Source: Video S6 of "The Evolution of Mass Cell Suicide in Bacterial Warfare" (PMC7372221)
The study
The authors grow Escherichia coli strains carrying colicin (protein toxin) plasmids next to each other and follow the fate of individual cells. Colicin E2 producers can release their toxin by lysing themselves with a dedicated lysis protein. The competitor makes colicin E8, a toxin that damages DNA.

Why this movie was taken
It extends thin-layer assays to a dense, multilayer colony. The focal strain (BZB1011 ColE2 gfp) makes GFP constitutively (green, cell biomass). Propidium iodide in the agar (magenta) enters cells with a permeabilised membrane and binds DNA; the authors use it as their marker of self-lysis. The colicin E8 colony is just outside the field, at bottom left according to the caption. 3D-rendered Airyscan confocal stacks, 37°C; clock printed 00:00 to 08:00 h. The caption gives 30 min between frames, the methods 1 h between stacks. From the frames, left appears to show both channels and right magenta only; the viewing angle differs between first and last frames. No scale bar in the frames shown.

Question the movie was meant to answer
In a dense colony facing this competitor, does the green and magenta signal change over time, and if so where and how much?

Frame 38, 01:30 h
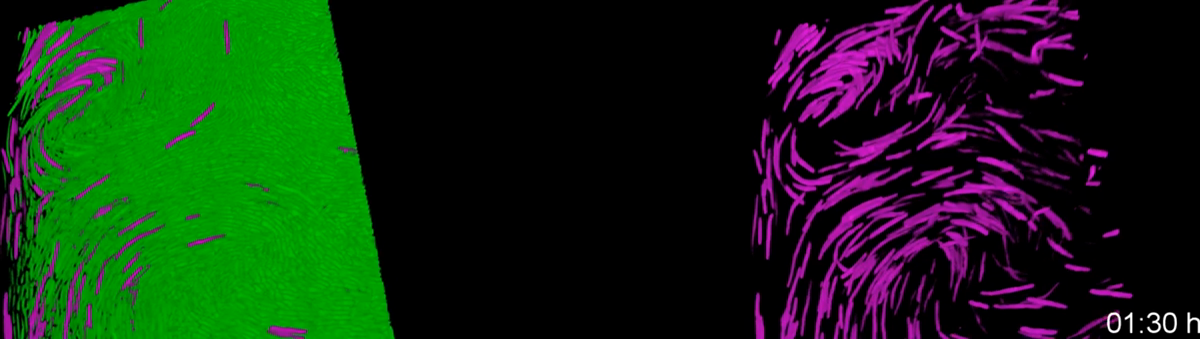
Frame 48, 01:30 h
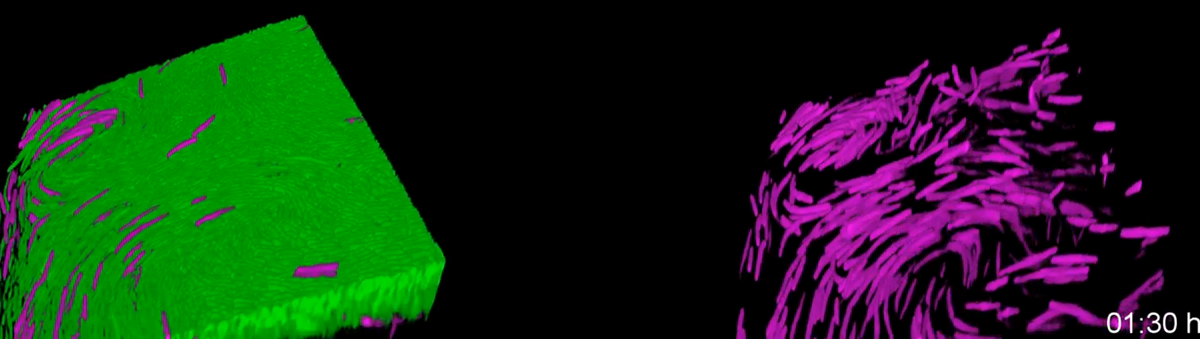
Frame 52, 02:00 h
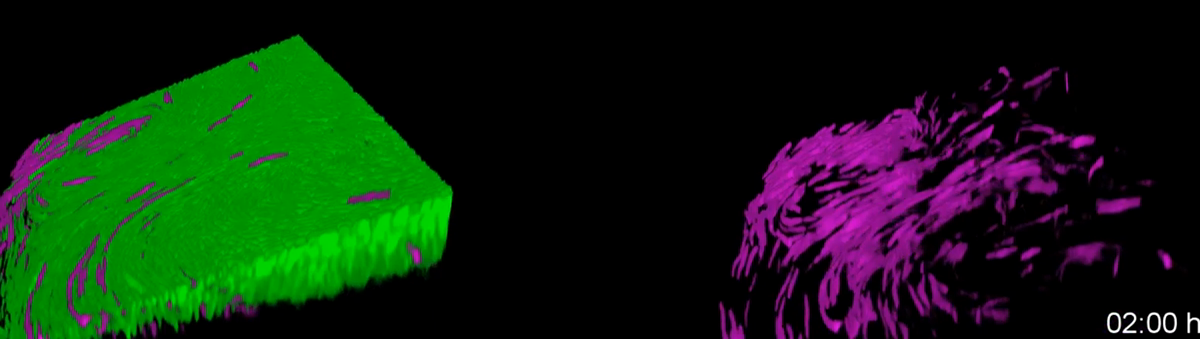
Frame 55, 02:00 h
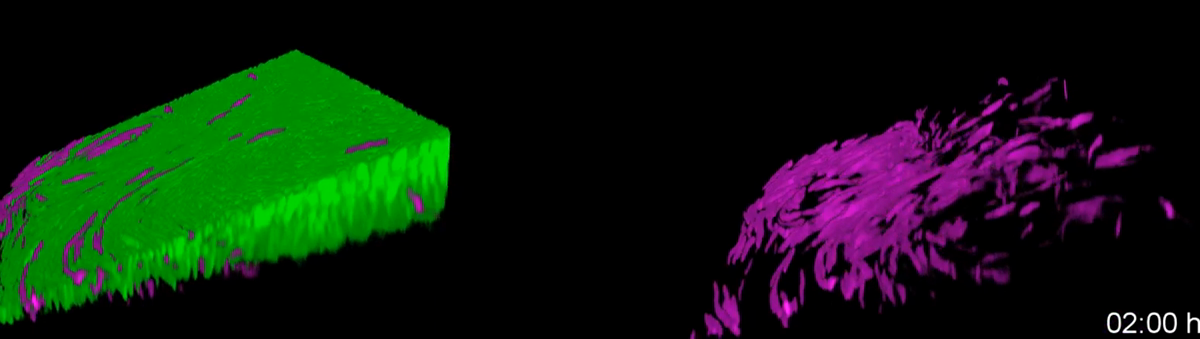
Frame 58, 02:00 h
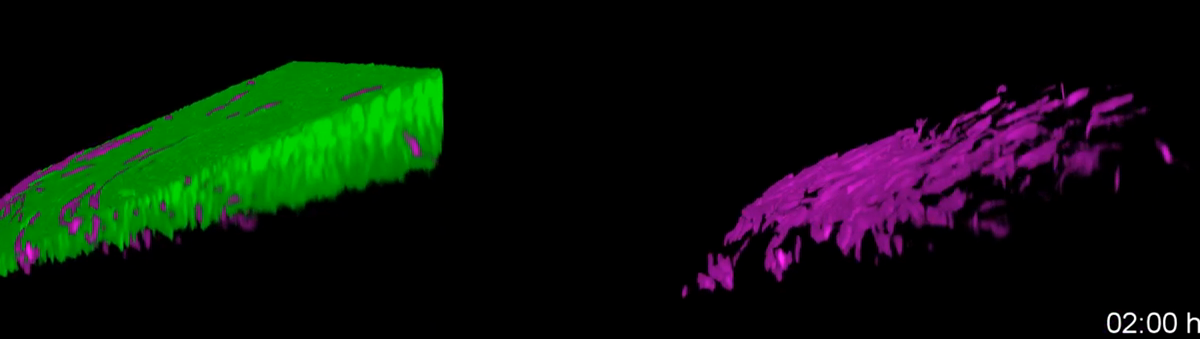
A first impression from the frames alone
Lysis comes in two phases, with a lull in which GFP-filled cells reoccupy the surface. Seen: propidium-positive cells rise to 01:30. From 03:30 to 04:30 the stained band behind the margin breaks into short pieces and GFP-filled cells occupy much of that surface. Stained cells then rise to near confluence from 05:00. The notes describe this as a lull; the point to pursue is that the same surface seems to be rebuilt and then lost. Inference: an early-responding fraction lyses, delayed or less exposed cells regrow over the remains, and a later trigger takes the majority. That trigger could be accumulated E8, released E2, slowed growth, or DNA damage from repeated imaging. A single diffusing front would not readily give two phases. Changed imaging between stacks could still mimic the lull.

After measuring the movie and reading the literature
Dead-cell stain dips before mass lysis
In one dense bacterial colony facing a rival, the stain marking burst cells dips for about an hour before sweeping across the colony, and the dip seems to mix loss of stain, covering by unstained neighbours and possible imaging changes rather than a clear pause in dying.

The test that would decide the cause, raw stacks at fixed settings, cannot be run. What can be said comes from one rendered field with 17 stacks.

The rise, dip and rise are present. With the camera fixed, magenta falls from 11.4% of the lit block at 03:30 to 3.9% at 04:30, then reaches 87% at 08:00. The PI-only view, however, is lowest at 04:00 and is already rising at 04:30. So the surface looks quietest when staining underneath is already increasing.

In a registered central window the two steps differ. From 03:30 to 04:00 the merged and PI-only views fall equally, 26% and 27%. From 04:00 to 04:30 the merged view falls another 27% while PI-only rises 15%. The first step is a loss of detectable PI, seen also in 2 of 2 isolated rods that nothing green could hide. The second is covering or displacement of stained surface bodies.

Followed bodies support this: 8 of 9 are smaller at 04:30 and 1 of 9 is larger. Automatic matching exceeds chance, 35 of 45 and 22 of 37 against 0.40 and 0.30. A footprint test I first considered proved uninformative. One polygon of five bodies expands 1.36-fold, which gives the first reader's regrowth partial support, though flow and growth cannot be separated.

PI does fall after lysis in isolated cells. In Video S3, corrected for background, stained pixels drop from 96% to 62% between 15 and 150 minutes. In S5 the same measure drops only to 81%, and total area stays flat. Neither loss is fast enough alone to explain the dip here. Ghost cells losing PI is published (PMC5007472).

A changed PI setting is a strong rival, at about 30%. An abrupt PI-only fall at 01:30-02:00 left the surface unchanged, and some bodies look larger at 05:00. It could explain the first step but not the opposite signs in the second.

The late phase is clear: by 05:30 over 80% of the surface nearest the margin is stained against about 6% farthest away. This fits toxin arriving from that side. A separate second trigger is untested, and 0 of 2 eligible movies show two phases.

The paper plots dense colonies only at 0 and 8 hours and does not mention the dip. The useful residue is a caution: snapshot staining may not be cumulative in such colonies.

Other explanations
1. PI gain, threshold, focus or processing changed between stacks (30%). For: abrupt PI-only fall at 01:30-02:00 without surface change; equal -26/-27% fall in both views at 03:30-04:00; 2 of 2 isolated rods shrink in one step; larger bodies at 05:00. Against: GFP steady; opposite signs of the two views at 04:00-04:30; bodies shrink unequally. It could explain the first step fully, not the second.
2. Two biological waves with survivor regrowth and a separate second trigger, as first proposed (15%). For: polygon expansion 1.36x; surface covered while PI-only rises; late rise much larger. Against: new staining beneath is already rising at 04:30; 8 of 9 matched bodies persist smaller instead of being replaced; 0 of 2 other movies show two phases; no trigger readout.
3. Flow out of the field as main cause (5%). For: bodies move between stacks. Against: central bodies shrink while still in view.
4. Repeated-imaging DNA damage as cause of the late rise (untested here). Figure S2 WT colonies stay near 0% PI after 8 h imaging, but WT lacks the lysis plasmid, so light-induced self-lysis is not excluded. The gradient from the margin argues for the competitor.

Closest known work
Nearest: PMC5007472 (opened, passages). Lysed bacterial ghosts lose PI through DNA loss, faster than bleaching (1-3%); PI-positive cells are overgrown by unstained ones, so the live share nears 100% and then falls once toxin is expressed. Same: loss of stain from dead bodies, and a dip followed by a rise. Differs: microfluidics, not a colicin colony. Left as new: only that such a dip is visible in this one dense colicin colony.
PMC4353708 (opened, passages): colicin E2 timing heterogeneous at low stress, synchronous at high stress. Same: early minority, later majority expected. Differs: mitomycin C, single cells, no dip.
PMC7055308 (opened, passages): E2 release timing and competition; no two-phase lysis in passages read.
PMC4337318, PMC6482146: search abstracts only.
Searches for two-wave colicin lysis found none.

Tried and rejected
PI-only footprint retention of surface bodies: rejected, random footprints score as high. First left-right offset search (600-700 px) was wrong; true offset about 752, 12 px, and those overlaps were discarded. First S3 fading figures lacked background correction (57% at 150 min); corrected to 62%. Pair spacing ratios ranged 0.8-1.6, so some matches or perspective are imperfect. Matches diag21, big39 and the upper-edge body were doubtful and excluded. Optical-flow divergence 0.05-0.07 is weak. GFP texture coarsens from 05:00, confounded by new gaps. Isolated rods could not be followed to 04:30 in the PI-only view because of crowding. Voxel counts by depth cannot be obtained from renderings.

